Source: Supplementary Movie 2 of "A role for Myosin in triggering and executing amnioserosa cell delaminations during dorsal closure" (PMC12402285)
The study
The authors film living Drosophila embryos during dorsal closure, when the epidermal sheets on both sides move towards the dorsal midline over the amnioserosa, an extra-embryonic epithelium. They study how individual amnioserosa cells leave the tissue basally (delamination), and the roles of myosin and the apoptotic pathway.

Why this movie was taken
It is a genetic test of the apoptotic pathway. The AS-GAL4 driver expresses RHG miRNA, three microRNAs that inhibit the pro-apoptotic genes reaper, hid and grim, in the amnioserosa. The single grey channel is ECad:GFP (E-cadherin), which outlines cell junctions. The dorsal side is imaged by confocal microscopy and shown as a projection. Frames are 2 min apart, from -40 to 214 min on the printed clock; 0 min is probably when the two posterior spiracles first meet dorsally, the paper's staging rule. The scale bar is unlabelled (10 µm in the paper's figures).

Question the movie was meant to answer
How do amnioserosa cells behave during dorsal closure when these pro-apoptotic genes are inhibited, and do any individual cells leave the tissue?

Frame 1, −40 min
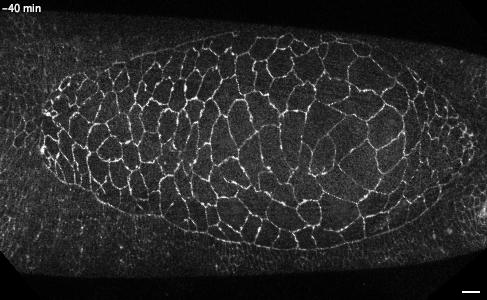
The amnioserosa, a single sheet of large, flat squamous cells, still fills a wide eye-shaped opening on the embryo's back, so closure is at an early stage. ECad:GFP marks the adherens junctions that couple these cells to each other and, along the smooth rim, to the much smaller epidermal cells on either flank. In normal closure, known from other work, pulsed actomyosin contraction shrinks amnioserosa apices and pulls the epidermis inward, helped by an actin cable at the epidermal edge and by zippering where the two sheets meet at the canthi. A minority of cells also drop out basally during closure, which has been linked to caspase activation and adds to tissue tension. Reaper, Hid and Grim trigger that pathway by blocking the caspase inhibitor DIAP1; here the RHG microRNAs should lower all three in the amnioserosa alone, testing whether cells can still leave.

The sheet now looks continuous. Its cells vary greatly in apical area, being broad toward one half and narrower in the other, with crowded small cells at both canthi. Some junctions are wavy, suggesting low tension along them, while others are straight. Small apices are present, but one frame cannot distinguish delamination from a reversible contraction pulse, and no rosette closing around a vanishing cell is clear.

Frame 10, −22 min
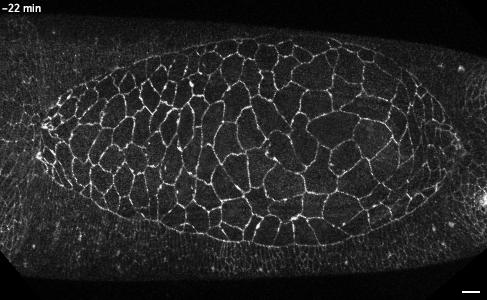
The amnioserosa is remodelling its apices vigorously while shrinking little overall. Neighbouring cells widen, narrow and bend out of step, most visibly among the large central cells, whose outlines change within minutes and partly recover. This fits the asynchronous actomyosin pulses known from other work, although E-cadherin does not show myosin directly and 2 min sampling is too coarse to resolve individual pulses. So cells lacking full reaper, hid and grim activity apparently still deform actively.

These fluctuations have produced only slight net closure: the epidermal margins have moved in by a few per cent at most, and both canthi remain broadly in place. Beside one flank, narrow epidermal cells lie elongated toward the midline, as expected of cells being drawn dorsally.

The sheet stays continuous through the shape changes, so its junctions are accommodating them. I cannot follow any cell through a complete, irreversible apical loss, so there is no clear delamination yet; but this early window says little about whether the knockdown prevents it.

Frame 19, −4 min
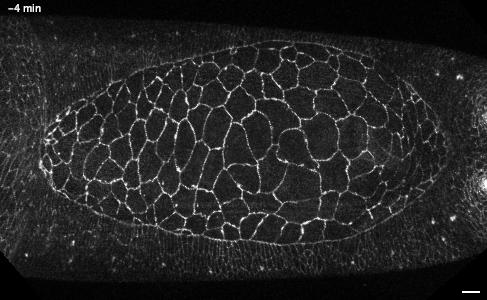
The amnioserosa is still pulsing more than it is closing, but the embryo's posterior end has begun to reorganise. The two bright ECad:GFP-rich whorls behind the opening, probably the posterior spiracles, have moved closer together across the midline and slightly forward. They have not yet met, which fits a clock whose zero is set by their meeting. The posterior canthus has moved inward and become blunter, and the amnioserosa cells beside it look more crowded. That suggests local compaction or tissue curving out of the plane, and does not by itself show that cells have been lost.

The large central cells keep exchanging apical area with their neighbours: their borders swing from bowed to straight and back within a few minutes, consistent with continuing contractile pulses. The flanks have advanced only by a few per cent.

I cannot follow any apex to complete closure with its neighbours meeting over it. The knockdown tissue therefore remains contractile and cohesive, with no clear delamination so far.

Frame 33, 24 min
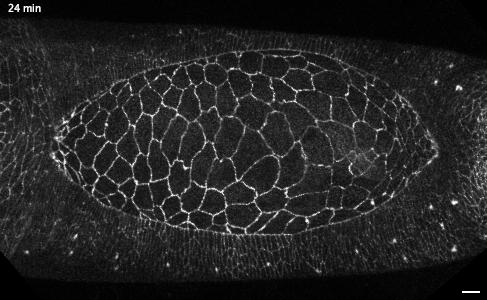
Closure is now producing net progress: the amnioserosa is losing area as a sheet while its individual cells keep pulsing. The epidermal flanks have narrowed the opening by roughly a tenth, and its length has shortened slightly less, with both ends moving in by similar amounts.

The posterior canthus, blunt at −4 min, has drawn into a sharp point with smooth margins converging on it. This suggests that the epidermal edges are coming under tension and that zippering is being set up there, although the movie shows neither actin cables nor a clear new seam. The small amnioserosa cells inside this corner remain crowded.

Large central cells trade area and bend their shared borders throughout, yet those I can follow keep their apices; one rounded central cell even ends larger. Area loss is therefore probably spread across many cells rather than coming from conspicuous extrusion. Toward the posterior, a hazy patch with brighter, kinked junctions has emerged, perhaps a contracting group or underlying tissue. No apex clearly closes there, so delamination remains undemonstrated.

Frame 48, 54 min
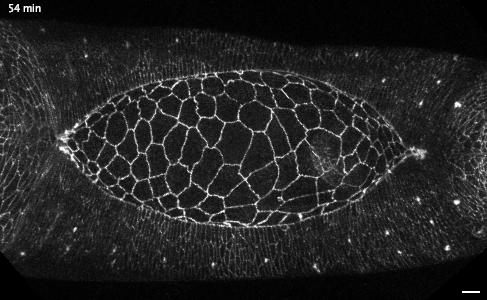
Closure is speeding up, and the posterior canthus has begun to zipper. The epidermal margins have narrowed the opening by roughly another sixth. ECad:GFP first concentrates into a bright knot at the posterior corner by about 40 min, and by 54 min a short stretch of joined margin lies behind the open tip. The opposing epidermal edges are probably meeting and building new junctions there, with crowded amnioserosa cells just ahead of the seam. The anterior corner brightens too but advances less.

Within the sheet, apices still fluctuate, but many junctions end straighter, which may mean rising tension or less slack membrane as cells shrink. The small, kinked cell beside the hazy patch seems to persist, reshaping rather than vanishing. The haze also shifts relative to the cell outlines and holds a fine mesh, so underlying tissue now seems likelier than a contracting group. I still see no clear delamination: closure is proceeding in the knockdown without obvious cell loss.

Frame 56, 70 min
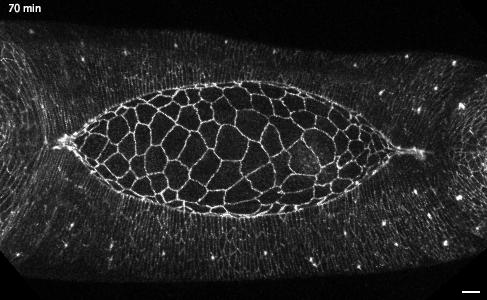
Closure is now fast, with the epidermal flanks narrowing the opening by about 14% in 16 min while its length falls by only about 6%. The posterior canthus zippers steadily: the ECad:GFP-rich knot of 54 min has drawn out into a seam more than half as long again, with the open tip moving forward as the epidermal edges presumably join behind it. The anterior corner has gained only a short tail.

The amnioserosa appears to be losing area mostly by apical shrinkage. The large central cells end smaller and more compact, with straighter borders, although neighbours still swap area along the way. Along the flanks, marginal cells are squeezed into slivers parallel to the epidermal edge, which could later hide cell loss.

The hazy patch now lies largely within a different cell outline, further supporting underlying tissue. A tiny bright junctional knot near one flank persists without resolving; it could be a folded junction or a very small apex. I still see no clear delamination.

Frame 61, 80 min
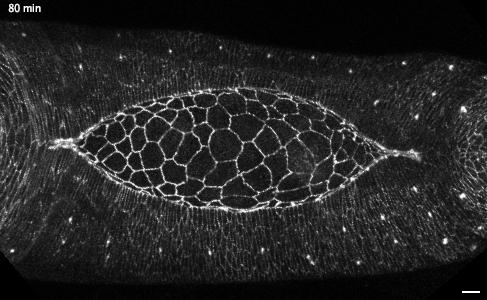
The amnioserosa keeps contracting as a cohesive sheet, and both canthi are now zippering. The opening has lost about 9% of its width and 5% of its length in 10 min, keeping up the recent pace. The anterior corner, previously lagging, has drawn its ECad:GFP-rich tail into a clear seam as the open tip retreats. The posterior seam lengthens by roughly a fifth: its open tip moves forward about twice as far as its rear end, so the epidermal edges are joining there while the tissue behind is also pulled along.

Just ahead of the posterior canthus, one small amnioserosa cell appears to narrow to a slit with bright, thick junctions by 78 min, then partly reopens by 80 min. This looks more like a strong contraction pulse than a committed exit, although a bright kinked junction remains there. The tiny knot near the flank also persists without closing. I see no clear delamination, and area loss still seems shared among shrinking cells.

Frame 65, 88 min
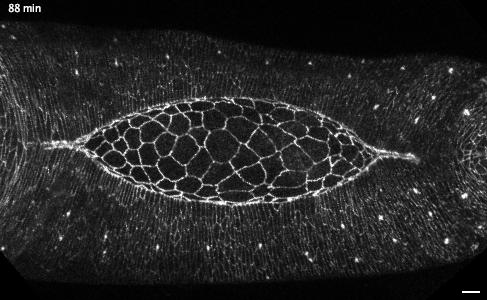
Closure is accelerating: the epidermal flanks have narrowed the opening by about 13% in 8 min, against roughly 4–5% in length, so most of the lost area still comes from the flanks advancing. Both canthi are zippering and their ECad:GFP-rich seams have lengthened, the anterior one now nearly matching the posterior.

Shrinkage is uneven among the amnioserosa cells. The large rounded central cell keeps almost all of its apex, while a cell beside one epidermal margin flattens to about half its height, mostly by 84 min, and stays flattened. The advancing edge is probably compressing its neighbours, although active contraction of those cells would look similar.

The kinked junction ahead of the posterior canthus and the tiny flank knot both persist. Another small, wedge-shaped cell near the opposite flank has become narrow, but its apex has not visibly closed. It is worth following; so far the knockdown sheet stays continuous, with no clear delamination.

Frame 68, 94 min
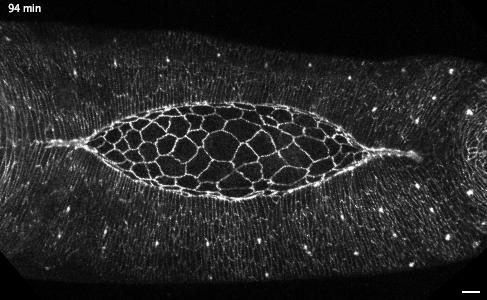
Both canthi are zippering together. The posterior ECad:GFP-rich seam has lengthened by roughly a quarter while its rear end stayed in place, and the anterior open tip retreats about as far, lengthening its seam by about a fifth. The epidermal edges are probably joining at both tips rather than the seams simply being carried along. The opening has lost about 9% of its width and 5% of its length in 6 min, so it is shortening faster than at 88 min.

Amnioserosa shrinkage remains uneven: the rounded central cell keeps nearly all its apex, while a neighbour toward one flank shortens markedly across the embryo.

The small wedge-shaped cell flagged at 88 min has not left. It stays outlined throughout and ends as a clear, slightly more open oval, so its narrowing was reversible, as in a contraction pulse or passing compression. The small bright-edged cell near the posterior canthus and the flank knot also persist. The knockdown sheet still shows no clear delamination, although slivers along the margins are increasingly hard to follow.

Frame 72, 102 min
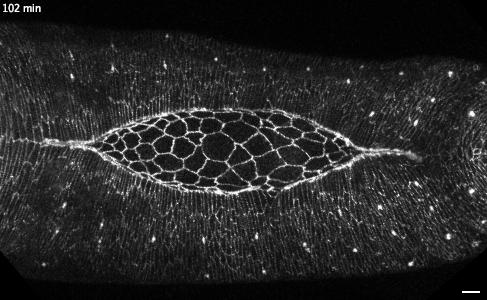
Zippering continues at both canthi at about equal rates while the flanks keep advancing. In 8 min the opening loses about 13% of its width and 6% of its length, so it still closes mainly across the embryo and shortens at about the pace of the previous interval. Each ECad:GFP-rich seam lengthens by roughly a sixth. Both seams' outer ends stay nearly in place, which suggests the epidermal edges are joining at the open tips.

The amnioserosa shrinks mostly through its smaller and marginal cells. The rounded central cell still keeps most of its apex, while cells along one flank are pressed into slits that partly merge with the bright margin. Some may be tucking beneath the epidermis, but a projection cannot separate that from individual exit.

A small cell beside the rounded one has a bright, kinked border and may be contracting. It remains outlined, so I still see no clear delamination.

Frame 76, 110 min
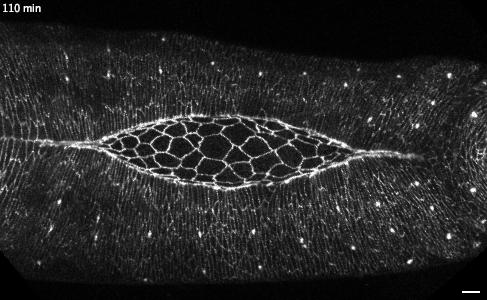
The amnioserosa is again closing mainly across the embryo. The opening loses about 12% of its width in 8 min and about 6% of its length, much as in the previous interval. The two open tips still retreat by similar amounts and both seams lengthen modestly. The posterior seam's hooked rear end straightens, perhaps because the joined epidermis is under lengthwise tension.

Compression remains concentrated in marginal cells. Near one flank, a cluster of small cells flattens into narrow, bright-edged slits. On the opposite flank, the kinked stretch of margin smooths and its small ECad:GFP profiles become hard to resolve. Those cells may be tucking under the epidermis, but hidden exit cannot be excluded.

The rounded central cell loses about a seventh of its apex and becomes more polygonal. Its small neighbour stays outlined while their kinked border straightens, so the contraction suspected at 102 min did not lead to exit. I still see no clear delamination.

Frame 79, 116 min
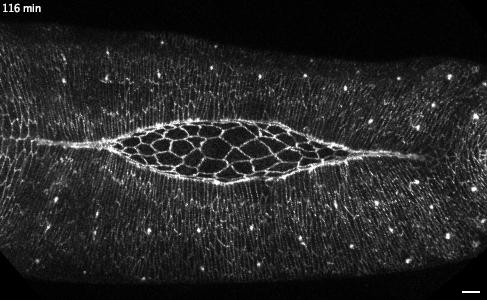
The amnioserosa keeps closing mainly across the embryo: the opening loses about 13% of its width in 6 min, faster than in the last interval, against roughly 4–5% of its length. The anterior tip retreats most and its ECad:GFP-rich seam lengthens while the outer end barely moves, consistent with continued zippering there.

Shrinkage now reaches deep into the interior. The rounded central cell loses about a fifth of its apex, mostly by flattening across the embryo, and the cell posterior to it becomes a diamond elongated along the body axis. The next cell toward the posterior canthus loses about a third of its apex, mostly between 112 and 114 min, and a bright kinked junction appears along its edge. It opens again slightly by 116 min, which resembles a contraction pulse superimposed on lasting shrinkage.

The small neighbour of the central cell loses only about a tenth of its apex. It stays outlined as a small triangle beside a thick, kinked junction in every frame, so it is not leaving. No interior cell closes its apex here.

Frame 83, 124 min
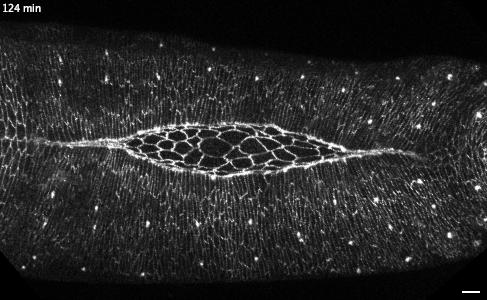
The amnioserosa is now closing faster across than along the embryo, with the anterior canthus doing most of the shortening. In 8 min the opening loses about 16% of its width and 9% of its length. The anterior tip retreats at least twice as far as the posterior one, whose seam changes little. Meanwhile the older, outer end of the anterior seam dims. The joined epidermal cells there may be losing their enriched ECad:GFP as the seam matures, although a change in tissue height could contribute.

Interior cells share the shrinkage unevenly. A large cell beside the rounded central one loses about a third of its apex, mostly after 118 min, while the central cell loses almost none and becomes a smoother, shallower oval.

The small neighbour of the central cell shrinks by about a quarter but remains a distinct wedge beside its bright, kinked junction in every frame. Its slow, partial narrowing fits the general shrinkage of the sheet, not a rapid exit. No interior cell loses its apex in this interval.

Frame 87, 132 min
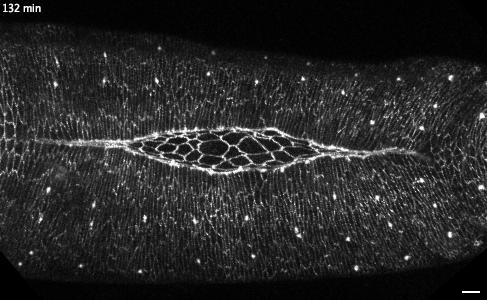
The amnioserosa is now closing lengthwise about as fast as across: in 8 min the opening loses roughly 13% of both length and width. The lead has passed to the posterior canthus, whose open tip retreats about four times as far as the anterior one, mostly after 126 min. Its ECad:GFP-rich seam lengthens by about a third, but the newest part still shows closely paired lines. The epidermal edges there are probably drawn close together around flattened amnioserosa cells, not yet fully joined, so tip retreat may overestimate true zippering.

Interior shrinkage stays uneven. The rounded central cell and its neighbour toward one flank both flatten across the embryo, while the large cell posterior to it keeps its apex almost unchanged. Between those two large cells, a small apex shrinks by about a tenth but remains outlined at 132 min. The small wedge on the anterior side of the central cell also stays open beside its kinked junction. Interior delamination is not shown, and the corner slits could hide exit.

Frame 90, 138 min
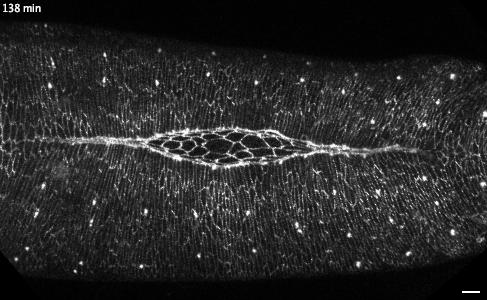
Both canthi now close quickly, and the anterior one takes over the lead. In 6 min the opening loses about 15–18% of both length and width, faster than in the previous interval. The anterior tip retreats up to about twice as far as the posterior one, with its largest step between 132 and 136 min, and the epidermal edges behind it draw into a thick ECad:GFP-rich band. At the posterior end the margins come still closer, but paired lines remain visible within the bright new stretch, so flattened amnioserosa cells probably still lie between or beneath the edges there. One epidermal margin moves more than the other, but the seams shift the same way, so embryo drift or rolling probably explains much of that difference.

The two large central cells flatten across the embryo but keep most of their length, and cells beside the margins are squeezed into slits. The small apices on either side of the rounded central cell stay outlined at 138 min, so their shrinkage has not led to exit. Interior delamination is still not shown, while loss at the margins and corners stays unresolvable.

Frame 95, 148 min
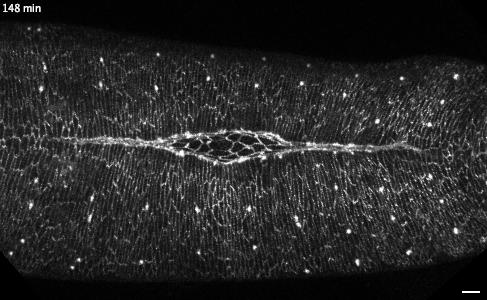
Closure has shifted toward lengthwise shortening: in 10 min the opening loses roughly a quarter of its length but only about 15% of its width. Both canthi now contribute comparably. The posterior tip moves mostly in the first few minutes, then stalls; the anterior one advances more steadily. Epidermal margins are probably meeting behind both tips, although paired ECad:GFP lines persist just behind them, so some amnioserosa slivers may still lie between or beneath the edges.

The remaining amnioserosa stays cohesive. The two large central cells keep open apices, each shrunken by roughly a third. Small cells at the corners flatten, and several lose separate outlines as the margins converge. That order, from the corners inward, suggests they are being covered or internalised with the advancing seam, but individual exit there cannot be excluded.

Landmarks in the flanks move dorsally and spread slightly lengthwise, so the epidermis may be stretching along the body axis as it converges. Interior delamination is still not shown.

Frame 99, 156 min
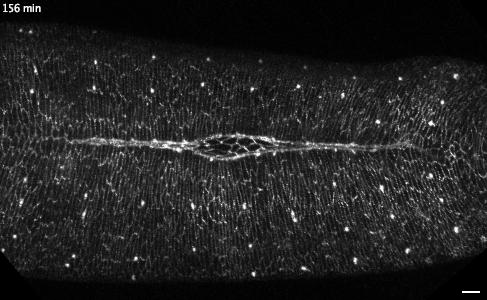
The amnioserosa is closing in both directions, slightly faster along the embryo: in 8 min the opening loses about a third of its length and a little over a quarter of its width. The anterior canthus accounts for most of the shortening. The epidermal margins draw together ahead of that corner by 152 min, leaving a small pocket of amnioserosa cells almost cut off behind the new tip. That pocket collapses into a slit of paired ECad:GFP lines by 154–156 min. So closure here partly leaps forward, and the cells behind the tip are probably covered or internalised as a group, though separate exits inside the pocket cannot be excluded.

The large cell nearest this advancing tip also flattens, its area becoming crossed by faint, broken outlines. Cells toward the other canthus shrink but stay clearly bordered, so the remnant is still cohesive.

Flank landmarks near the anterior end keep shifting outward while posterior ones barely move, consistent with continued lengthwise stretching of the epidermis. Interior delamination is still not shown.

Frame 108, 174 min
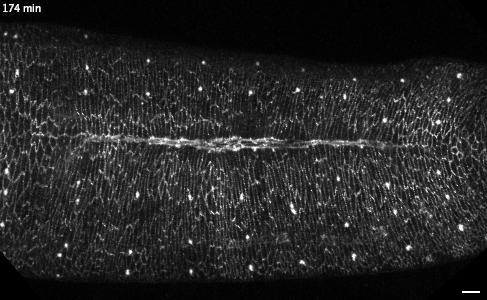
The last amnioserosa cells are being enclosed as a group, and this final step works mainly across the embryo. Both tips of the remnant barely move through 168 min while the epidermal margins approach along its whole length, ending the lengthwise phase seen at 156 min. The opening stays clearly cellular until about 164 min, narrows by 168 min, then collapses to a slit by 172–174 min.

Its large apices flatten together. By 174 min only a fine ECad:GFP mesh and paired lines remain between the margins, so the edges have met or nearly met, probably over compressed amnioserosa cells being internalised. No apex is seen vanishing alone inside an open sheet, though separate exits within the slit would be hidden.

The older, outer parts of both seams fade further, suggesting junctions there are losing their enriched E-cadherin as they mature. Flank landmarks still converge dorsally, but now spread lengthwise at both ends. Closure has thus almost finished despite the knockdown, without demonstrated delamination.

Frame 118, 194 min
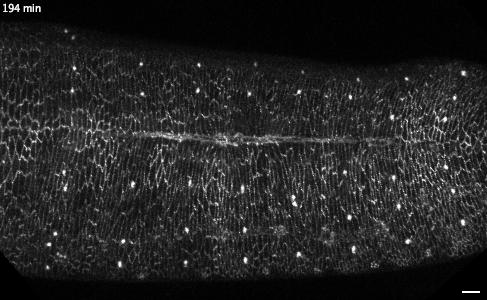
Closure is essentially complete, and the epidermis is now turning its seam into ordinary tissue. The ECad:GFP-rich line loses its outermost stretch at the anterior end and dims along the rest. Flank junctions stay clear, so bleaching alone is unlikely, and the joined cells are probably clearing surplus E-cadherin or drawing it into normal-sized junctions. At that end, polygonal epidermal cells are now outlined up to and across the midline where the seam was.

The last paired lines persist longest near mid-seam, where small mesh-like loops remain visible until about 190 min, then become fainter and harder to separate by 194 min. They could be trapped amnioserosa remnants being internalised or interlocking epidermal edges; E-cadherin alone cannot distinguish these.

Landmarks on opposite flanks still converge, by roughly 5–7% across the outer rows and about 10% in the rows nearest the central and anterior seam, while the flanks lengthen by 4–5% overall. The epidermis therefore keeps reshaping after the edges meet, most strongly beside the new seam. Knockdown thus allowed closure to finish, without demonstrated delamination, though hidden loss within the seam remains possible.

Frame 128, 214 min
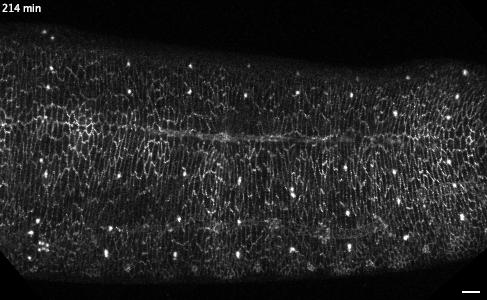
The epidermis is remodelling its closed seam into ordinary epithelium while the embryo's back keeps converging and extending. The ECad:GFP-rich line dims gradually and shortens from both ends, leaving a faint band and one small knot near mid-seam. Cells across the old midline toward the anterior end become clearly outlined, with bright polygonal borders, so surplus E-cadherin is probably being removed or redistributed into individual junctions. The loops suspected of being amnioserosa remnants at 194 min no longer resolve; they may have been internalised.

Landmarks beside most of the central seam converge by roughly 7–10% while the flanks lengthen by about 5%, most strongly toward the anterior end, where the seam faded first, and hardly at all posteriorly. In the anterior lateral epidermis, a cluster of about six ECad:GFP-rich spots becomes distinct, possibly a sensory organ developing or entering view.

The RHG knockdown amnioserosa thus allowed complete closure, with no individual delamination demonstrated. That fits a requirement for these genes in cell exit, but without a knockdown measurement or a view beneath the margins, it cannot prove it.

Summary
Dorsal closure combines a contracting amnioserosa, advancing epidermal flanks and zippering canthi. ECad:GFP shows junctions, so the forces are inferred. From −40 to about 0 min the amnioserosa cells traded apical area with little net closure. Junctions that were wavy and uneven at −40 min were mostly straight by 70 min, suggesting rising tension or less slack membrane. The opening lost over a third of its width by 70 min, two thirds by 110 min and more than four fifths by 138 min. Its length fell more slowly, by roughly a quarter, two fifths and three fifths. The posterior canthus began zippering by about 54 min and the anterior clearly by 80 min. They then advanced at similar rates to 110 min and afterwards took turns to lead: anterior to 124 min, posterior from 126 to 132 min, anterior again to 138 min. From 138 to 156 min shortening dominated. The remaining cells then flattened together, and the opening became a slit by 172–174 min. By 214 min most of the seam's surplus ECad:GFP had faded, and polygonal junctions crossed the midline near the ends.

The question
The movie answers this partly. With RHG miRNA expressed, amnioserosa cells still fluctuated, shrank and stayed cohesive, and closure finished. I saw no interior cell clearly constrict and vanish. Every small suspect that could be followed reopened or stayed outlined (80, 94, 110, 124 and 138 min), including one beside the central cell that kept an open apex next to a thick, kinked junction until about 146 min. In the control (AS-GAL4, ECad:GFP) movie excerpt, by contrast, an interior cell shrinks to nothing within about seven frames and leaves a new straight junction rather than a rosette. In other work about 10% of amnioserosa cells leave during closure, with additional cells leaving at the canthi and beside the epidermis (PMC10775355). Those are the places where this view is poorest: resolvable outlines roughly halve between 66 and 110 min, and losses there cannot be assigned to delamination or tucking under. The control margins meet at about 130 min on the same kind of clock, some 40 min earlier, but this is one embryo each. The movie fits reduced exit but cannot show alone that the knockdown prevented it.

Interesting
First, apical shrinkage is uneven. A rounded central cell lost only about a third of its apex between 70 and 110 min, while the opening lost nearly 60% of its area and marginal cells became slits. Advancing edges may compress the margins, or contractility may differ between cells. The pattern is fairly certain, its cause is not. Myosin imaging with cell tracking, plus laser cuts at margin and centre, could separate these.

Second, the anterior end leapt forward at 152–156 min, when the margins met ahead of the tip and nearly isolated a pocket of amnioserosa cells. Those cells may be internalised as a group. I am moderately sure of the pocket but not of its fate. Amnioserosa-specific membrane labelling with cross-sectional views would show it.

Third, the seam lost ECad:GFP from its older ends inward while flank landmarks kept converging and spreading lengthwise after 174 min. Junction maturation may accompany continued epidermal reshaping. The fading and spreading are fairly certain, a link between them is a guess. Photoconvertible E-cadherin, endocytosis block in the epidermis and strain mapping could test it.

